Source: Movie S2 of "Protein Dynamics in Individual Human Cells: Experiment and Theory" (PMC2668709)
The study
The authors film living human cancer cells (H1299, non-small cell lung carcinoma) in which one protein is tagged with yellow fluorescent protein at its natural gene, measure its level in single cells over several cell cycles, and compare the measurements with models of protein production.

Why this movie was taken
It is one of the basic recordings of the clone with tagged PRC1 (protein regulator of cytokinesis 1, which organizes microtubules during cell division). No drug treatment is mentioned for it. It is a single panel showing only the yellow fluorescence channel in grey; brighter means more tagged PRC1. One allele carries the tag, as an internal exon, under native regulation. The red marker used to outline cells is not shown. Widefield fluorescence, 20× objective, cells in an incubated chamber. No clock or scale bar is visible in the first and last frames. The caption states 46 h in total and one frame per 20 min, but the file has 275 frames, which does not fit both (46 h would mean about 10 min per frame), so the true interval is unsure.

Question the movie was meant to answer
Where in the cell is tagged PRC1, and how do its location and amount change, if at all, as individual cells grow and divide?

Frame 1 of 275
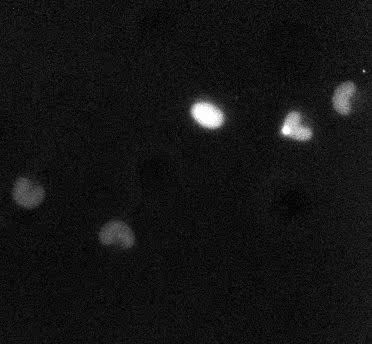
These are H1299 lung carcinoma cells in which one PRC1 allele carries YFP, so the signal follows PRC1 made under its own regulation. From other work, PRC1 crosslinks antiparallel microtubules. Human cells hold much of it in the nucleus during interphase, and its level tends to rise toward division. CDK1 phosphorylation restrains its bundling until anaphase; then, with the kinesin KIF4A, it builds the central spindle and later marks the midbody. The movie asks whether single cells show this cycle of place and amount.

At the start, five cells hold PRC1 mainly in their nuclei, which stand out as smooth oval or indented bodies while the cytoplasm is nearly dark. None shows a clear central spindle or midbody, so most are probably in interphase. The cells differ greatly in PRC1: one oval nucleus is far brighter than the rest and appears saturated, two are intermediate, and two are dim. An unsynchronized population could give this spread, with the brightest cell perhaps in G2 and the dim ones earlier, but lasting differences in expression could too. One indented nucleus also has a concentrated PRC1 spot at its edge, possibly an aggregate or a midbody remnant; one frame cannot decide.

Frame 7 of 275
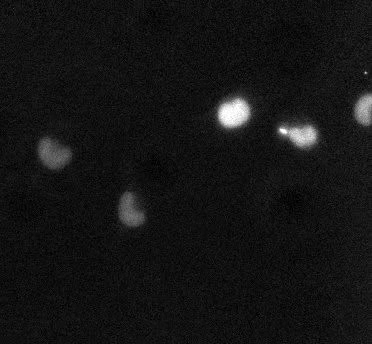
The cells remain in interphase with PRC1 held in their nuclei, and the concentrated PRC1 spot now shows itself to be a separate, probably cytoplasmic structure. It stayed against the indented nucleus through the first five frames, then appears clear of it as a short, bright rod after one blurred, out-of-focus frame. This weakens the idea of an aggregate inside the nucleus. The compact rod fits a midbody or its remnant, where PRC1 crosslinks tightly packed microtubules, but a cytoplasmic aggregate remains possible. The very bright cell on that side is an unlikely sister, since sisters should begin with similar PRC1 levels.

The two dim nuclei travel and change their outlines, as expected in crawling cells whose cytoskeleton pushes and deforms the nucleus. The brightest nucleus becomes rounder but keeps its PRC1 and a sharp edge, so it has not entered mitosis. The ranking of PRC1 levels among cells persists; the interval is too short to separate cell-cycle stage from lasting differences in expression.

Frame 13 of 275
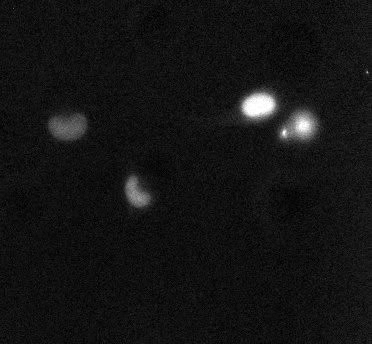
The cell beside the PRC1 rod has entered mitosis. Its nucleus is sharply outlined at first, then loses that edge over about two frames, leaving a roughly circular haze of PRC1 around a brighter centre that persists to the current frame. The matching transmitted-light recording shows the cell rounding into a ball with no visible nucleus and a single dark central mass, probably its chromosomes, so this is not merely defocus. Nuclear envelope breakdown would release PRC1, and binding to the spindle would give the bright centre; in other human cells tagged PRC1 reaches the spindle as soon as the envelope breaks (PMC8500333). No central spindle is visible, so anaphase has probably not begun. The rod blurs as its cell rises from the substrate, and it turns but stays beside the cell, which still fits a midbody remnant or aggregate.

The brightest cell crawls toward this neighbour, keeping PRC1 in an intact nucleus. The two dim nuclei also stay in interphase; the strongly curved one becomes narrower and brighter while its total PRC1 hardly changes, so this is compaction rather than new PRC1. The fifth cell has left the field.

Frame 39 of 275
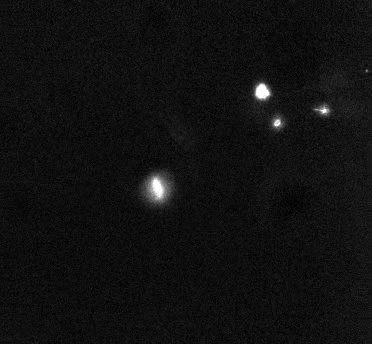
Two cells have divided and a third has begun. The rod's neighbour goes first: its PRC1 gathers into a band as two chromosome masses part in the matching transmitted-light recording, becomes ragged, and tightens into a compact body between two spreading daughters. The brightest cell follows about seven frames later. Within one frame its PRC1 collapses from a rounded cell into a saturated body flanked by faint lobes, which thin as the daughters crawl apart. Both follow the course of a central spindle, bundled by PRC1 and squeezed by the furrow into a midbody that leaves the daughters PRC1-poor.

The older rod probably survives its cell's division. It briefly merges with the new midzone, then lies in one daughter as a hollow ring, apart from the new midbody, which grows a thread. A ring seen face-on and a rod seen edge-on fit a retained midbody remnant better than an aggregate.

The curved-nucleus cell, long one of the dim ones, has entered mitosis. Its PRC1 stays nuclear until the cell rounds up and brightens, then fills a round haze, and now forms a sharp bar. The cell is lengthening across that bar, so this is probably an anaphase midzone. The other dim cell migrates out of the field with its nucleus intact.

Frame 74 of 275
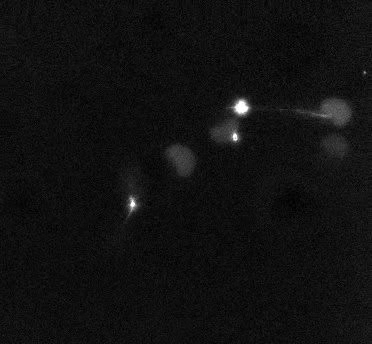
The cells have finished dividing, and PRC1-poor daughters are refilling their nuclei. The bar in the mitotic cell contracts within one frame into a compact body between two faint lobes, and very faint nuclei later emerge on either side. This is a central spindle maturing into a midbody, which keeps most of the visible PRC1.

Near the older bright bodies, four nearly dark patches become smooth, steadily brighter nuclei; they are the four daughters of the two earlier divisions. Gradual recovery while the midbodies stay bright probably reflects new synthesis and nuclear import, though some PRC1 release is possible. Sisters recover unequally: at the end one daughter of the brightest cell has about twice the nuclear PRC1 of the other.

That brighter sister is the one joined to the largest body, whose tail lengthens into a thread along a stretched intercellular bridge, probably PRC1-coated microtubules. The small threaded midbody instead comes loose from one daughter and draws in along its thread to the other, the ring-bearing one, where it dwindles to a dot over the nucleus and disappears. This is one-sided inheritance after severing. The ring, already in that cell, persists beside the same nucleus, so remnants in one cell can differ greatly in lifetime.

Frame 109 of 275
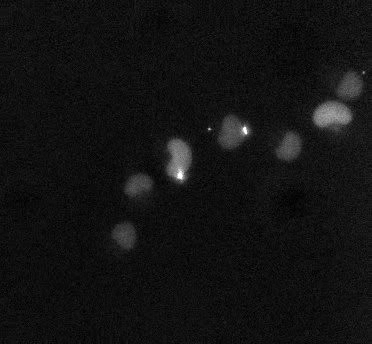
The daughters complete separation and rebuild nuclear PRC1 as their midbody structures come apart. The long thread breaks near the large body, and its remaining piece draws in to the recipient nucleus, leaving a bright spot that fades to a diffuse patch. As it does so, that nucleus gains PRC1 faster than its sister, rising by about two thirds within 13 frames against about one third. This fits a severed bridge whose PRC1-coated microtubules retract, disassemble and release some PRC1 to one daughter. The large body is left against the ring-bearing cell, which comes from another division, and shrinks to a dot.

In the later division the midbody splits into two spots and is gone within a few frames. Its two daughter nuclei then brighten gradually and end similar. Their rise continues long after the bright spots vanish, favouring new synthesis over midbody recycling alone.

A compact PRC1 body also arrives from outside the field. It crosses cell-free substrate at several nuclear widths per frame, sticks to the curved-nucleus cell's edge, and over about ten frames is drawn against the nucleus. It was therefore free in the medium, probably a shed midbody remnant now being engulfed. In other cancer cells, shed remnants are engulfed by non-sister cells (PMC7994562). The ring persists beside its nucleus. A new cell enters the field; all visible nuclei remain in interphase.

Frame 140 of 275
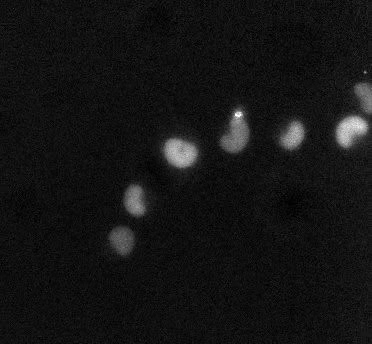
The cells spend this interval in interphase, rebuilding their PRC1 pool in intact nuclei; none rounds up or forms a central spindle. All seven nuclei brighten, unequally, which fits continued synthesis and import as cells advance toward G2, though stage cannot be read from PRC1 alone. The small nucleus beyond the ring-bearing cell roughly doubles its PRC1 with little change in size, so compaction explains little of its rise. In the pair of dim neighbours, the sisters of the later division, one overtakes the other: its total nuclear PRC1 more than doubles, against about a 1.7-fold gain in its partner. Its nucleus does not shrink, so the sisters really do accumulate PRC1 at different net rates.

The remnants differ in stability. The compact body on the curved nucleus spreads and fades, and is gone within about ten frames, consistent with degradation or disassembly after that cell took it up. The lone dot left from the large body disappears too. The ring persists with little loss of signal, moving with its cell and showing a hollow centre, which favours a retained midbody remnant over a random aggregate.

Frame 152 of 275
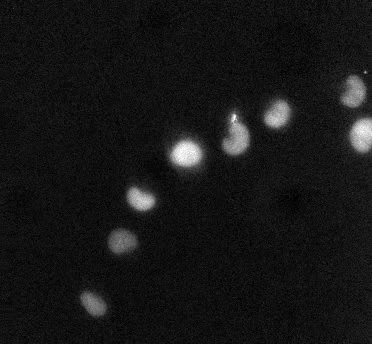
The cells remain in interphase and keep accumulating PRC1 in their nuclei, and the cell between the ring-bearing cell and the dim pair may be nearing mitosis. Its nucleus rounds up, becomes more compact and turns markedly brighter with a faint halo, while a darker, probably nucleolar, spot becomes hard to see. Its total PRC1 rises by roughly 40%, so compaction alone cannot explain the gain. Late G2 or early prophase would fit. No spindle is visible, so envelope breakdown is unproven.

The brighter of the sisters keeps pulling ahead: its total nuclear PRC1 rises by about half, against about a quarter in its dim partner. The small nucleus beyond the ring-bearing cell gains PRC1 as it enlarges slightly, so synthesis and import, not compaction, drive its rise.

The ring separates from the nuclear tip, shows its hollow centre, then narrows to a rod as the nucleus meets it again. A midbody remnant tilting outside the nucleus explains both shapes. Another interphase cell crawls into the field.

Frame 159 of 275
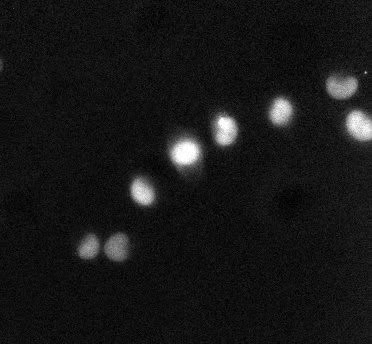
The brightest cell still holds its PRC1 in a compact nucleus, which bends to an angular outline and rounds up again, while its cell body draws in. Envelope breakdown has not happened, so it is probably in late G2 or prophase. Its faint PRC1 haze extends persistently to one side of the nucleus. Pure out-of-focus glare should be more even, so this is probably a small cytoplasmic pool, perhaps weakly bound to interphase microtubules.

The ring-bearing cell draws its remnant against the nucleus until the two overlap, leaving a brighter patch at one end. Its nucleus shortens and brightens at the same time, while its total PRC1 rises only about a tenth, so compaction and overlap explain most of the change without much new PRC1.

The unequal sisters keep their difference. Another dim cell crawls up beside the dimmer one, and their nuclei end side by side, but this is migration, not division. The curved nucleus of the cell near the field's edge turns and reshapes as its cell moves.

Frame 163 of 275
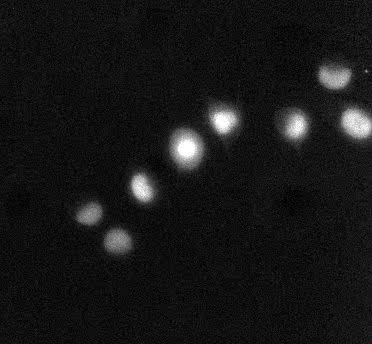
The brightest cell has now entered mitosis. PRC1 breaks out of its compact nuclear shape and fills a larger oval cell body, while the brightest part goes from two unequal lobes to an off-centre mass, then a sharp bar, then a round core. Envelope breakdown would release PRC1 into the cytoplasm, and the bar and core are probably PRC1 on a spindle that turns relative to our view. The bar lies along the cell's long axis, which fits a metaphase spindle better than an anaphase midzone, usually set across that axis. No separated daughters or furrow appear.

The ring-bearing cell and the small-nucleus cell beyond it now show bright cores with blurred edges, faint surrounding PRC1 and thin tails. They are probably rounding toward mitosis, with cytoplasm drawn into processes, though defocus could contribute. The ring is no longer distinct. The other cells remain in interphase.

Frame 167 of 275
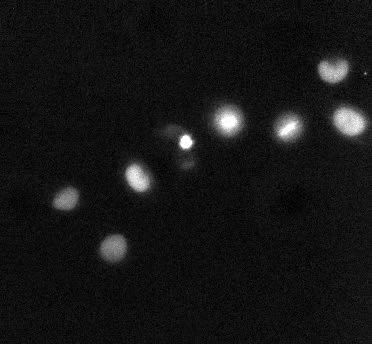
The brightest cell has divided, and nearly all its visible PRC1 has moved to the division plane. Its round core holds for a frame, then becomes a thick bar. One frame later (about 10 to 20 min) the bar is a compact, saturated body between two very faint lobes, which move apart and fade as the body shrinks. The bar lies across the line joining the future daughters, so this is probably PRC1 on the anaphase central spindle, squeezed by the furrow into a midbody and leaving the daughters PRC1-poor. Its mother's division took the same course.

The ring-bearing and small-nucleus cells are in mitosis, not merely defocused. In the former, PRC1 spreads through a broad, mottled body, as after envelope breakdown, then gathers in a core. In the latter, the core becomes a sharp bar, either midzone or a side-on spindle. These two are sisters, born together from the rod's neighbour, so their near-synchrony fits a cycle timing inherited from one mother. The other cells stay in interphase.

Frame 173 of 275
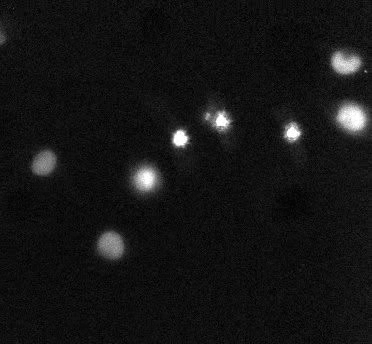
The ring-bearing and small-nucleus cells have now divided, each packing most of its visible PRC1 into a midbody-like body. In the small-nucleus cell the bar collapses within one frame (about 10 to 20 min), and the faint daughters lie on either side of the bar's former plane. This identifies it as an anaphase midzone rather than a side-on spindle. The ring-bearing cell goes from core to short bar to compact body, one frame behind. The bodies then persist while the faint lobes stretch and dim, as PRC1-poor daughters spreading and thinning would.

A small hollow ring reappears beside the ring-bearing cell's new body. It is probably the old midbody remnant, hidden by mitotic PRC1 but not dissolved, so such remnants can outlast a division.

The brighter probable sister rounds up, and its nuclear edge gives way to a haze around a bright centre, probably mitotic entry. Its dim partner remains in interphase, so sisters can diverge in timing as well as PRC1 level. The bright nucleus beyond the small-nucleus cell rounds and brightens, perhaps approaching mitosis.

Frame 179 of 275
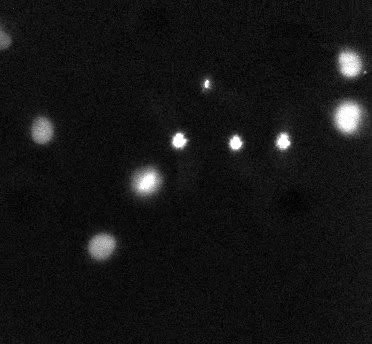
The three recent divisions have reached a slow stage, in which compact midbodies retain most of the visible PRC1. The bright bodies persist for all six intervals (roughly 60 to 120 min) and tighten slightly as the faint daughter lobes fade. No nucleus has visibly refilled, consistent with earlier recovery needing prolonged synthesis. Severing of the bridges cannot be judged here.

The old remnant separates steadily from the ring-bearing cell's new midbody, turning between rod and oval shapes. One daughter carries it away, inside or on its surface, so remnant inheritance is asymmetric.

The brighter sister remains in mitosis. Its PRC1 first spreads more evenly through the rounded cell, then concentrates into an oblique core. This fits envelope breakdown followed by spindle binding; no furrow or daughters appear, so anaphase is unproven. The very bright cell beyond the small-nucleus cell, a different cell from the one that divided first in this round, keeps a rounded nucleus without a clear spindle, while the curved nucleus near it compacts and its indentation shrinks. The dim cells remain in interphase.

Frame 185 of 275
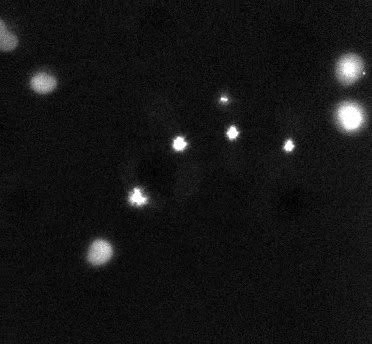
The brighter sister has divided, moving nearly all its visible PRC1 to the division plane. Within one frame (about 10 to 20 min), its hazy cell body gives way to a saturated, irregular mass between two faint lobes, which separate and fade. The earlier oblique core lay across this division axis, so it was probably already an anaphase midzone, on which PRC1 bundled microtubules before furrowing compacted them. The dim partner stays in interphase and keeps its nuclear PRC1.

The small-nucleus cell's midbody shrinks, suggesting compaction or PRC1 loss, while the other two older midbodies change little. Barely detectable patches near the brightest divided cell's midbody may be daughters beginning to refill.

The old remnant shows its hollow ring again and now moves back toward the ring-bearing cell's midbody. Its earlier separation was therefore not a one-way departure: the daughter carrying it spreads back against its sister and may still be tethered.

The curved nucleus becomes round with a haze around a bright core. Its cell has rounded up in the matching transmitted-light recording, so this is mitotic entry with envelope breakdown rather than defocus, though no anaphase is visible yet.

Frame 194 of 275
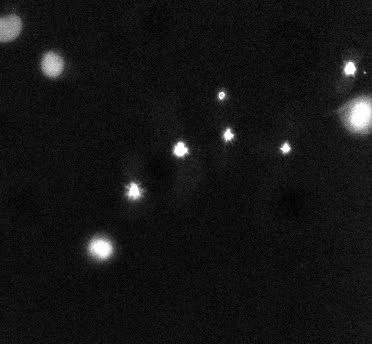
The curved-nucleus cell has divided. The rounded cell holds its PRC1 core for several frames, then within two frames (about 20 to 40 min) gives way to a compact, saturated body between two faint lobes, which dim as the body tightens. This repeats the earlier pattern of PRC1 bundling midzone microtubules and being packed into a midbody.

The very bright cell beside it enters mitosis. Faint PRC1 spreads throughout a tapered cell body around its saturated core, as after envelope breakdown. In the matching transmitted-light recording the cell has rounded up, leaving only a thin retraction fibre, so the taper is not an interphase cell spreading. Saturation hides the exact moment the nuclear edge is lost.

The dim sister brightens gradually, then develops a core with a soft edge, probably approaching or entering mitosis well after its partner. The older midbodies persist, with the small-nucleus cell's shrinking further, while their daughters barely refill. The old ring remains intact and hollow. The two far interphase nuclei reshape as their cells move.

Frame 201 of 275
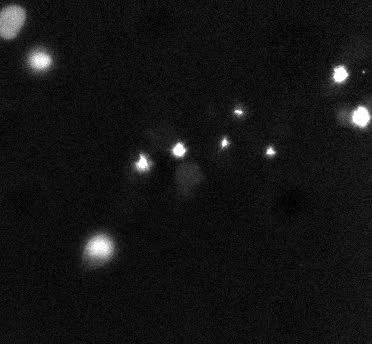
The very bright cell beside the curved-nucleus cell's midbody has divided. Its taper retracts as it rounds up fully; then, within one frame (about 10 to 20 min), its PRC1 collapses into a saturated body flanked by a faint lobe. The other daughter lies at or beyond the edge of the field. PRC1 has probably been bundled on the midzone and packed into a midbody. This cell is a sister of the brightest divided cell, yet divides 33 frames after it, so sisters can separate widely in timing.

The brightest divided cell's daughters are now clearly refilling: one nucleus gains a smooth outline, with a fainter patch across the midbody. That midbody stays saturated, so new synthesis and import probably contribute, though saturation could hide some release. The ring-bearing and small-nucleus cells' midbodies shrink, while their daughters remain nearly dark.

One far nucleus flattens, then becomes a haze around a bright core while its neighbour stays crisp, suggesting mitotic entry. The dim sister's haze widens around its core, probably mitosis before anaphase. The old ring turns edge-on, still intact.

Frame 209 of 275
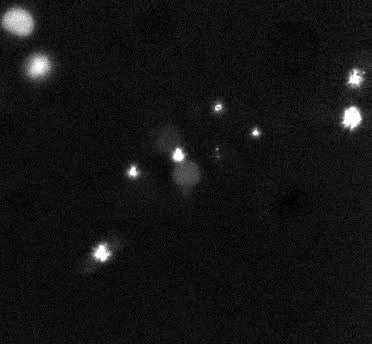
The dim sister has divided. Its rounded cell keeps PRC1 in a core, then within one frame (about 10 to 20 min) concentrates it into a saturated body between two faint lobes, which soon fade. This is probably furrowing packing the PRC1-bundled midzone into a midbody, 26 frames after its sister did so.

The midbody nearest the old ring, the ring-bearing cell's, splits into two spots that separate and nearly vanish. PRC1 may be leaving the two arms of a severed bridge by release or degradation. The old ring stays intact beside it, so PRC1-bearing remnants differ greatly in lifetime.

The brightest divided cell's two daughters keep refilling their nuclei, one far ahead of the other, on either side of a still-saturated midbody. The brighter sister's midbody shrinks and the curved-nucleus cell's grows ragged. The far hazy cell remains round, without anaphase, so mitosis there is still unproven.

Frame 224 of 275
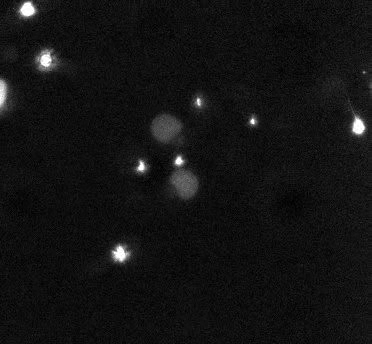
The two far cells have divided almost together, confirming that the long-hazy cell was heading into mitosis. That cell had drawn up into a ball about 20 frames earlier, at first keeping a thin spread skirt. Its neighbour kept a sharp nucleus until it rounded up, then showed a core in a haze. Within two frames (about 20 to 40 min) each had packed its PRC1 into a saturated body with faint daughter lobes, probably a midzone furrowed into a midbody. The unequal lead-ins suggest that a haze is a poor clock for envelope breakdown.

The brightest divided cell's daughters are now closer in nuclear PRC1: the lagging sister has risen from about a quarter to over four fifths of the other's level, so most of its delay was in timing or focus. Their midbody shrinks as the nuclei fill and separate, so released PRC1 may add to synthesis.

The very bright cell's midbody has grown a thread toward a barely visible patch, probably a daughter, as the first large body did, suggesting a stretched bridge. The ring-bearing cell's two spots are gone, while the old ring persists, now rod-like.

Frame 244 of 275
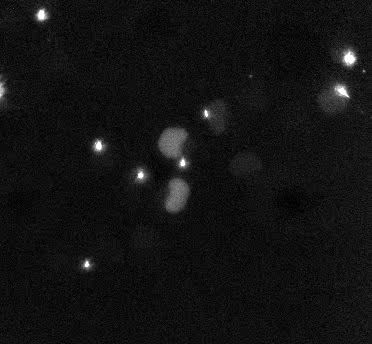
The older divisions' daughters are now leaving their PRC1-poor phase: faint nuclei emerge beside several shrinking midbodies. One appears beside the old remnant, which shows its hollow ring once more and then turns rod-like. The small-nucleus cell's midbody, meanwhile, dwindles almost to nothing. The brightest divided cell's daughters both brighten and become indented, but the lagging one stays about a fifth to a quarter behind, while their midbody shrinks yet stays bright. New synthesis and import probably drive most of this refilling, though saturation could hide some PRC1 release.

The threaded midbody follows a different path from the first large body. Its thread thickens, then shortens, and the whole structure ends as a wedge against one refilling nucleus. The bridge was probably severed on the far side, so that this daughter kept the midbody; the cut itself is not visible.

At the field's edge, a large, saturated cell dims to a haze, then shows a compact body with a faint lobe; a daughter spreading from it in transmitted light identifies another division. One recently divided far cell's mottled PRC1 tightens into a compact midbody that stays on one migrating daughter as the thin strands behind it stretch and disappear. This daughter has taken the whole midbody.

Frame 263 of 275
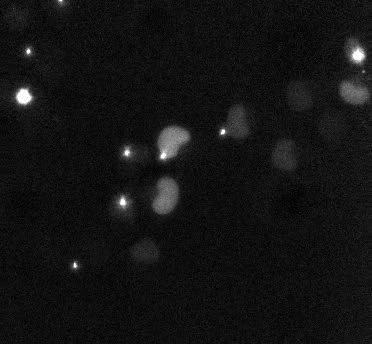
The cells are in the refilling phase, and several daughters rebuild nuclear PRC1 while midbodies shrink, break up or end up against one nucleus. The wedge-shaped midbody fragments into small spots at its daughter's nuclear edge within about ten frames, then vanishes. That nucleus gains roughly 40% in PRC1 over the interval, without a jump as the fragments disappear. Released PRC1 may contribute, but synthesis probably supplies most: fainter nuclei elsewhere also brighten gradually, and one with no midbody breaking up against it nearly doubles.

The brightest divided cell's midbody stays between the sister nuclei, shrinking, until it moves late onto the tip of one. The bridge has probably been cut and that daughter has kept the remnant, though overlap in projection could look the same. This daughter is the one that had lagged; its nuclear PRC1 now draws level with its sister's and then passes it.

The old remnant travels with its refilling nucleus, supporting retention by that cell. At the field's edge, the recently divided cell's saturated midbody moves fully into view and persists beside daughters too PRC1-poor to see. No new division is evident.

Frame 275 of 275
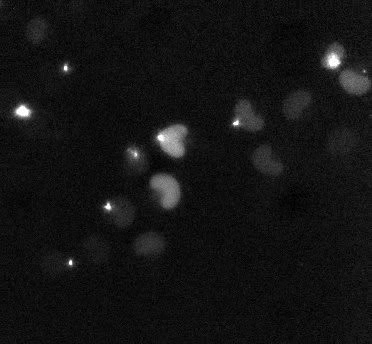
The cells end the movie in early interphase, refilling their nuclei with PRC1 while midbodies settle onto single daughters or come apart; no new division is visible.

The brightest divided cell's midbody stays on one daughter as its nucleus turns and folds, ending on a tip no longer facing the sister. This supports a severed bridge and one-sided inheritance. The keeper's nucleus now has modestly more PRC1 than its sister's, by about a fifth. Release from the remnant may add to its pool, but the sister refills without it, so synthesis probably supplies most.

Nearby, one midbody becomes grainy over an emerging nucleus, much as the wedge broke up earlier. Another, briefly three-pointed, lies beside a nucleus that has grown clearer. Two faint nuclei appear on either side of a third small midbody, its daughters. The compact remnant beside the lobed nucleus, the old ring, moves with it and persists.

Individual cells have thus cycled PRC1 from nucleus to division plane, then rebuilt nuclear PRC1 gradually, with variable timing and remnant fate.

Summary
H1299 cells cycle PRC1 between nucleus and division plane. From other work, CDK1 restrains PRC1's microtubule bundling until anaphase. Interphase cells hold PRC1 in the nucleus, where it accumulates, as in frames 109–159 (about 18–26 h at 10 min per frame; double at 20 min). At mitosis the nuclear edge gives way to a haze around a bright core. PRC1 then concentrates into a bar, the anaphase midzone, and within one or two frames is packed into a compact midbody between nearly dark daughters. Daughters refill their nuclei gradually, probably mainly by new synthesis and import, while midbodies shrink, fragment or settle on one daughter.

Three first divisions fell between frames 14 and 40 (2–7 h, or 5–13 h), and a second, spread-out round between 166 and about 240 (28–40 h, or 55–80 h). Six daughters traced with the matching transmitted-light recording re-divided 140–177 frames after birth: 23–30 h at 10 min per frame, which is more plausible for H1299 than 47–59 h.

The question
The movie answers location clearly and amount partly. PRC1 is nuclear in interphase (frames 1, 109), spreads through the rounded mitotic cell and gathers on a probable spindle, then midzone (163, 165), then occupies the midbody (167, 201), before daughters rebuild a nuclear pool (201–275). Repeated divisions support this order, and transmitted light confirms rounding, parting chromosomes and furrowing, although spindle and midzone microtubules are not themselves labelled. Nuclear PRC1 visibly rises through interphase, roughly 1.4- to 2.2-fold in brightness between frames 109 and 140, and is very low after division. Total PRC1 per cell remains uncertain because midbodies saturate, rounding concentrates signal, focus varies and cells are not outlined. Synthesis, release from midbodies and degradation therefore cannot be separated quantitatively.

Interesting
1. One ring-like remnant probably persists from the first frame to the last and through two divisions, losing only about a quarter of its signal, while other midbodies vanish. Another body drifts in through the medium, is taken up by an unrelated cell and is gone within about 25 frames. In other work, shed remnants are engulfed by non-sister cells and can persist there for up to 48 h (PMC7994562). Confidence is fairly high for the ring, though it was sometimes hidden, and moderate for uptake. Test: follow PRC1 with CEP55 or MKLP1 in confocal stacks, with membrane and lysosome markers.

2. Sisters differed in timing: the three pairs re-divided 1, 26 and 33 frames apart. In the 26-frame pair the brighter sister divided first. In the 33-frame pair the sister that refilled faster divided later, after the other had overtaken it near frame 152. A late rise in nuclear PRC1 may therefore track cell-cycle progress better than early level. Confidence in kinship and difference is high, in cause low. Test: track lineages with a FUCCI reporter and compare PRC1 at equal cycle stages.

3. Daughters begin with little visible PRC1. A nucleus receiving a retracting bridge thread gained PRC1 faster than its sister (frames 74–87), and the daughter keeping the brightest divided cell's midbody lagged first, then ended about a fifth ahead. Yet nuclei without a remnant also refill, and in other human cells midbody PRC1 hardly turns over (PMC8500333). Midbody packing may reset the pool, with synthesis restoring most of it. Confidence is moderate. Test: photoconvert midbody PRC1 to measure its return, and block translation to see whether refilling stops.

